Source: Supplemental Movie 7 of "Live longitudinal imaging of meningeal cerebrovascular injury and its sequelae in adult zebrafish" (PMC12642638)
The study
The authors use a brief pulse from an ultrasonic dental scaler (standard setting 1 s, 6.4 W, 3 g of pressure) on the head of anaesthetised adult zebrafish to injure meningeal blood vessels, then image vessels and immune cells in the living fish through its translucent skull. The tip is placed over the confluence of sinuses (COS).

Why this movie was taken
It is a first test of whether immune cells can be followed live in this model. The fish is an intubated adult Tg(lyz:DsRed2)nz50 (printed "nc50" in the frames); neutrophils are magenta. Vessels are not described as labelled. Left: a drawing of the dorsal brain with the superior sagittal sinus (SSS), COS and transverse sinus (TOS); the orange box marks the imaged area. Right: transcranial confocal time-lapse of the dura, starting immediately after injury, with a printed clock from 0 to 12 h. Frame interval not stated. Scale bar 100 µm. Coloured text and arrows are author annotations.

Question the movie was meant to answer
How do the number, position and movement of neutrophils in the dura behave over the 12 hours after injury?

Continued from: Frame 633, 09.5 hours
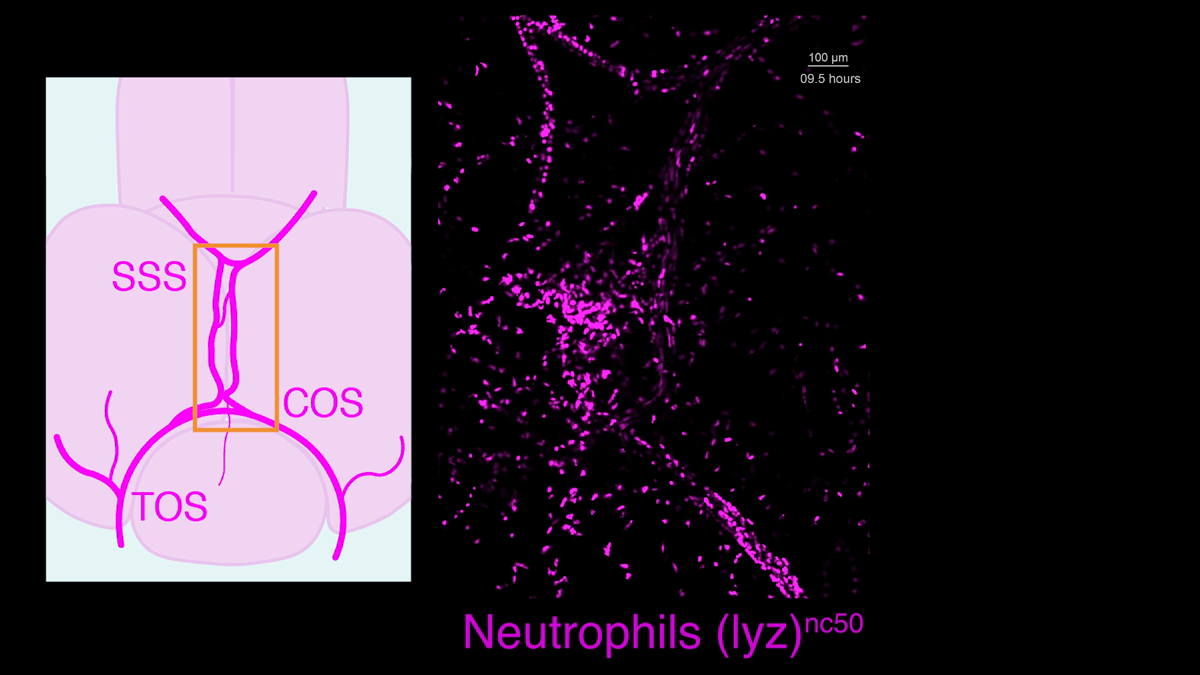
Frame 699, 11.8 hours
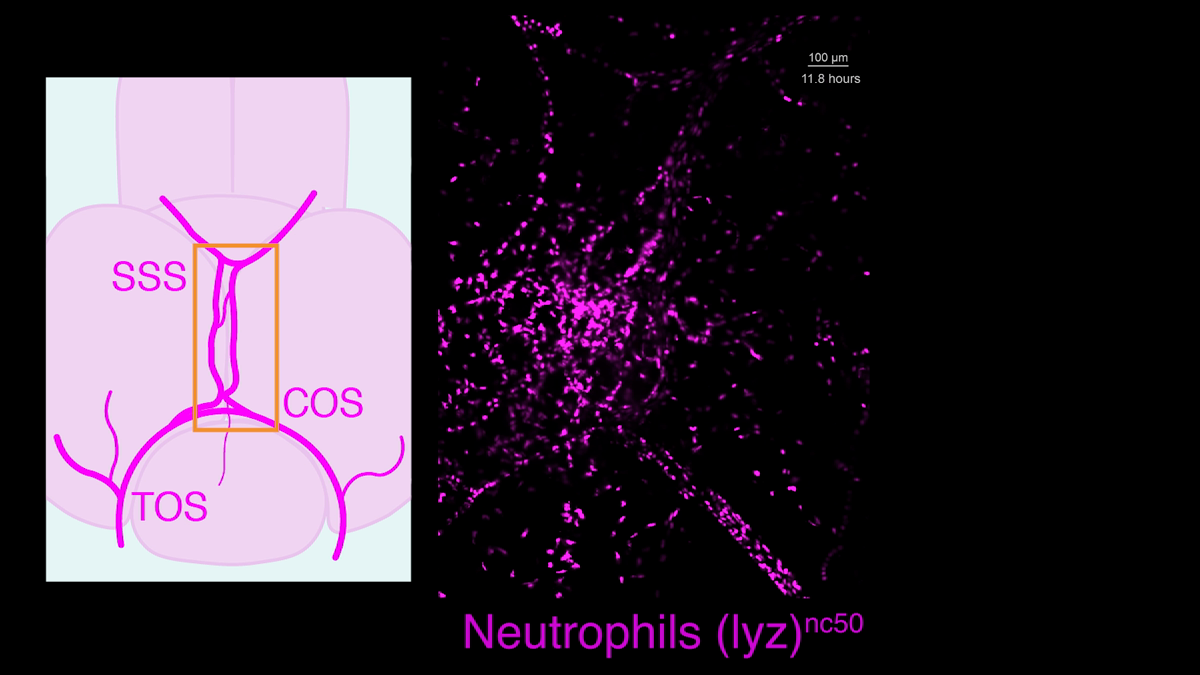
Neutrophils are now retained around the junction as a lasting accumulation. From 9.5 to 11.8 hours a dense core stays there in every scan, even as its outline changes and the anterior row thickens, then thins. Earlier clumps dispersed with the vessel rows, so this one passes the persistence test. Its surroundings change too: the lateral arm and trail toward the confluence blur into a broad patch of separate, irregular cells, several hundred micrometres across and much wider than any sinus, and cells lateral to the junction become clearly more numerous. That is best explained by neutrophils crawling in the dura around the injured vessels, probably held by local attractants, though no exit is seen and individual cells may be replaced.

The fixed group beside the opposite channel is still compact at 10.2 hours, then draws out into a file of cells reaching that channel, so it probably lay in a small side vessel and is an example of arrest rather than exit.

Neutrophils also remain behind the confluence, some in a line that may follow a small vessel, so convergence on the cluster is at most partial.

Blood traffic continues unevenly: the transverse sinus thins most at 10.8 and 11.2 hours and is only partly lined again by 11.8, when the upper part of the diagonal path packs with cells once more. That vessel is therefore still open to neutrophils beside the accumulation.

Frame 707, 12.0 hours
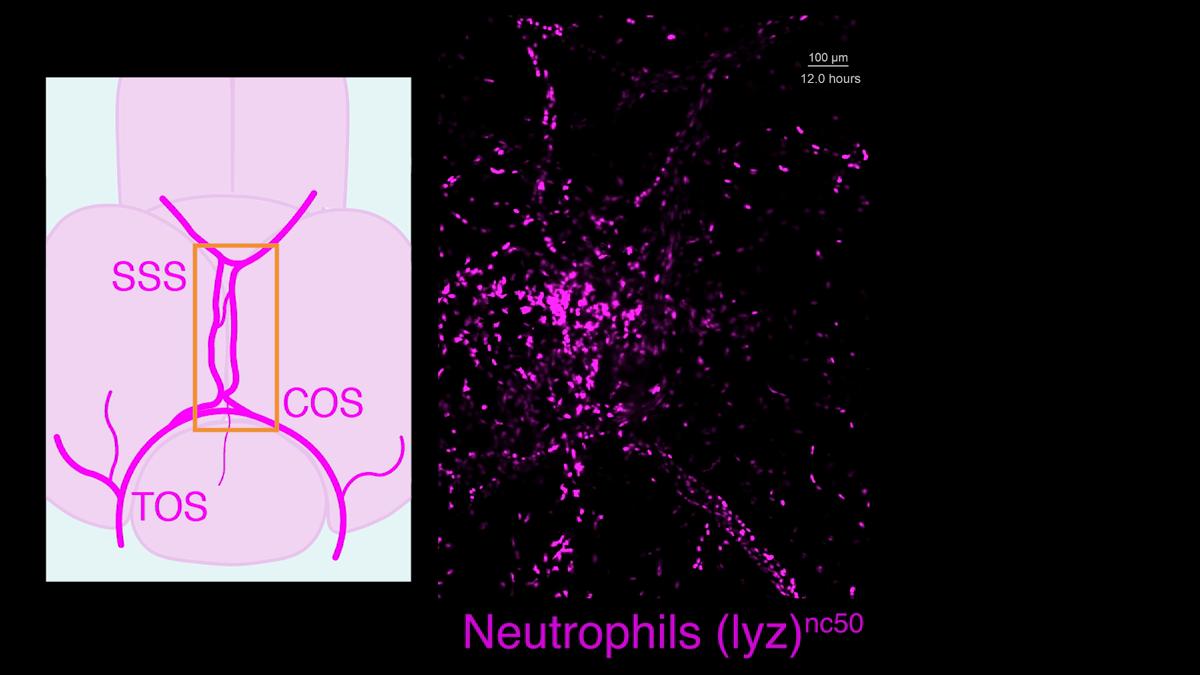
Neutrophils end the 12 hours still concentrated around the junction, while those in the vessels keep turning over, so retention and blood traffic coexist with no sign yet of resolution. In the one new scan, the core tightens on the side away from the opposite channel, and separate, irregular cells still surround it. Local crawling or further clustering could reshape it this way, though single cells cannot be matched between scans.

The vessel rows change more. The packed upper stretch of the diagonal path largely empties, so those cells were held only briefly, as in the first hours. The opposite channel carries only faint streaks, but cells around it are dim as well, so reduced traffic there cannot be told from a change of depth. Streaks also appear beside the confluence, probably faster flow, while the transverse sinus, which stays bright, thins to parallel rows, consistent with rolling along its walls. The anterior row thickens again.

Behind the confluence, cells line up along a path that may be the fine vessel in the drawing, so I probably assigned too many of them to tissue. Without an uninjured fish, imaging stress cannot be excluded as a contributor.

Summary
Neutrophils reach injured dura through its blood vessels; other work shows that inflamed endothelium slows them by rolling on brief adhesive bonds (PMC8230032) before they exit and follow attractants. At 0.0 hours few are present, mostly in loose rows along the sinus channels. From 0.2 to 1.3 hours many more arrive, and rounded cells line the curve, diagonal path and transverse sinus, consistent with rolling. Rows fill and empty between scans throughout, so most of these cells are held only briefly. From about 1.7 to 4.0 hours, separate, irregular neutrophils multiply around the junction and persist when neighbouring rows empty, suggesting exit into tissue. Total numbers then level off, so later change is mainly redistribution. Clumps at the junction form and disperse repeatedly until about 8.2 hours, while the confluence holds a looser gathering that fades later. From about 8.7 hours a dense mass stays at the junction, and by 11.8 a patch much wider than any sinus surrounds it. At 12.0 hours the accumulation remains, without clear resolution, while rows in the transverse sinus thin.

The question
The movie answers this partly. Number: distinct spots rise from about 120 at 0.0 hours to 300 at 1.0, 500 at 2.0 and 630 by 3.5, then stay near 600 to 740; crowding hides some cells. Position: the share of bright signal within 150 µm of the junction roughly doubles, from about 13% at 6.0 hours to 28% at 12.0. The 8.0-hour cluster alone does not prove retention; the scans from 8.7 to 12.0 do so for the group. Movement is only inferred. Scans are ten minutes apart, and only about a tenth to a quarter of spots, in rows or in tissue, find a neighbour at the same place in the next scan, not far above chance, so most cells move or are replaced. Speed, direction and rolling cannot be confirmed. Exit is likely but never seen, because vessels are unlabelled. A companion recording shows few stationary neutrophils before injury and many one day after, which supports injury as the cause, but no uninjured 12-hour comparison excludes imaging stress. Cells on the opposite channel's side dim without becoming fewer, so that channel's late fading may be optical.

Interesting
First, the lasting accumulation lies nearly 300 µm anterior to the confluence, where the tip was centred. The worst damage may be there, or the branch point may trap cells. I am confident of the position, not the cause. Vessel and dextran-leak imaging before and after injury would test this.

Second, the anterior row repeatedly fades near a fork with a lateral branch, from 0.2 hours onward, yet at times (for example 3.5 and 4.8 hours) runs through to the junction. Blood turning aside at the fork, a vessel dipping out of view, or waves of released cells could explain this. The pattern is clear, the mechanism uncertain; fast imaging of labelled red cells with labelled vessels would separate these and give flow direction.

Third, junction clumps disperse several times before one lasts, while a small group beside the opposite channel stays in place from about 5.8 to 10.2 hours and then draws out into a file. Early junction clumps may be vascular pile-ups, the small group firm arrest in a side vessel, and the late mass tissue swarming. I am confident that they differ in persistence, less of swarming. Photoconverting clump cells in vessel-labelled fish, with and without leukotriene B4 signalling blocked, would test it.

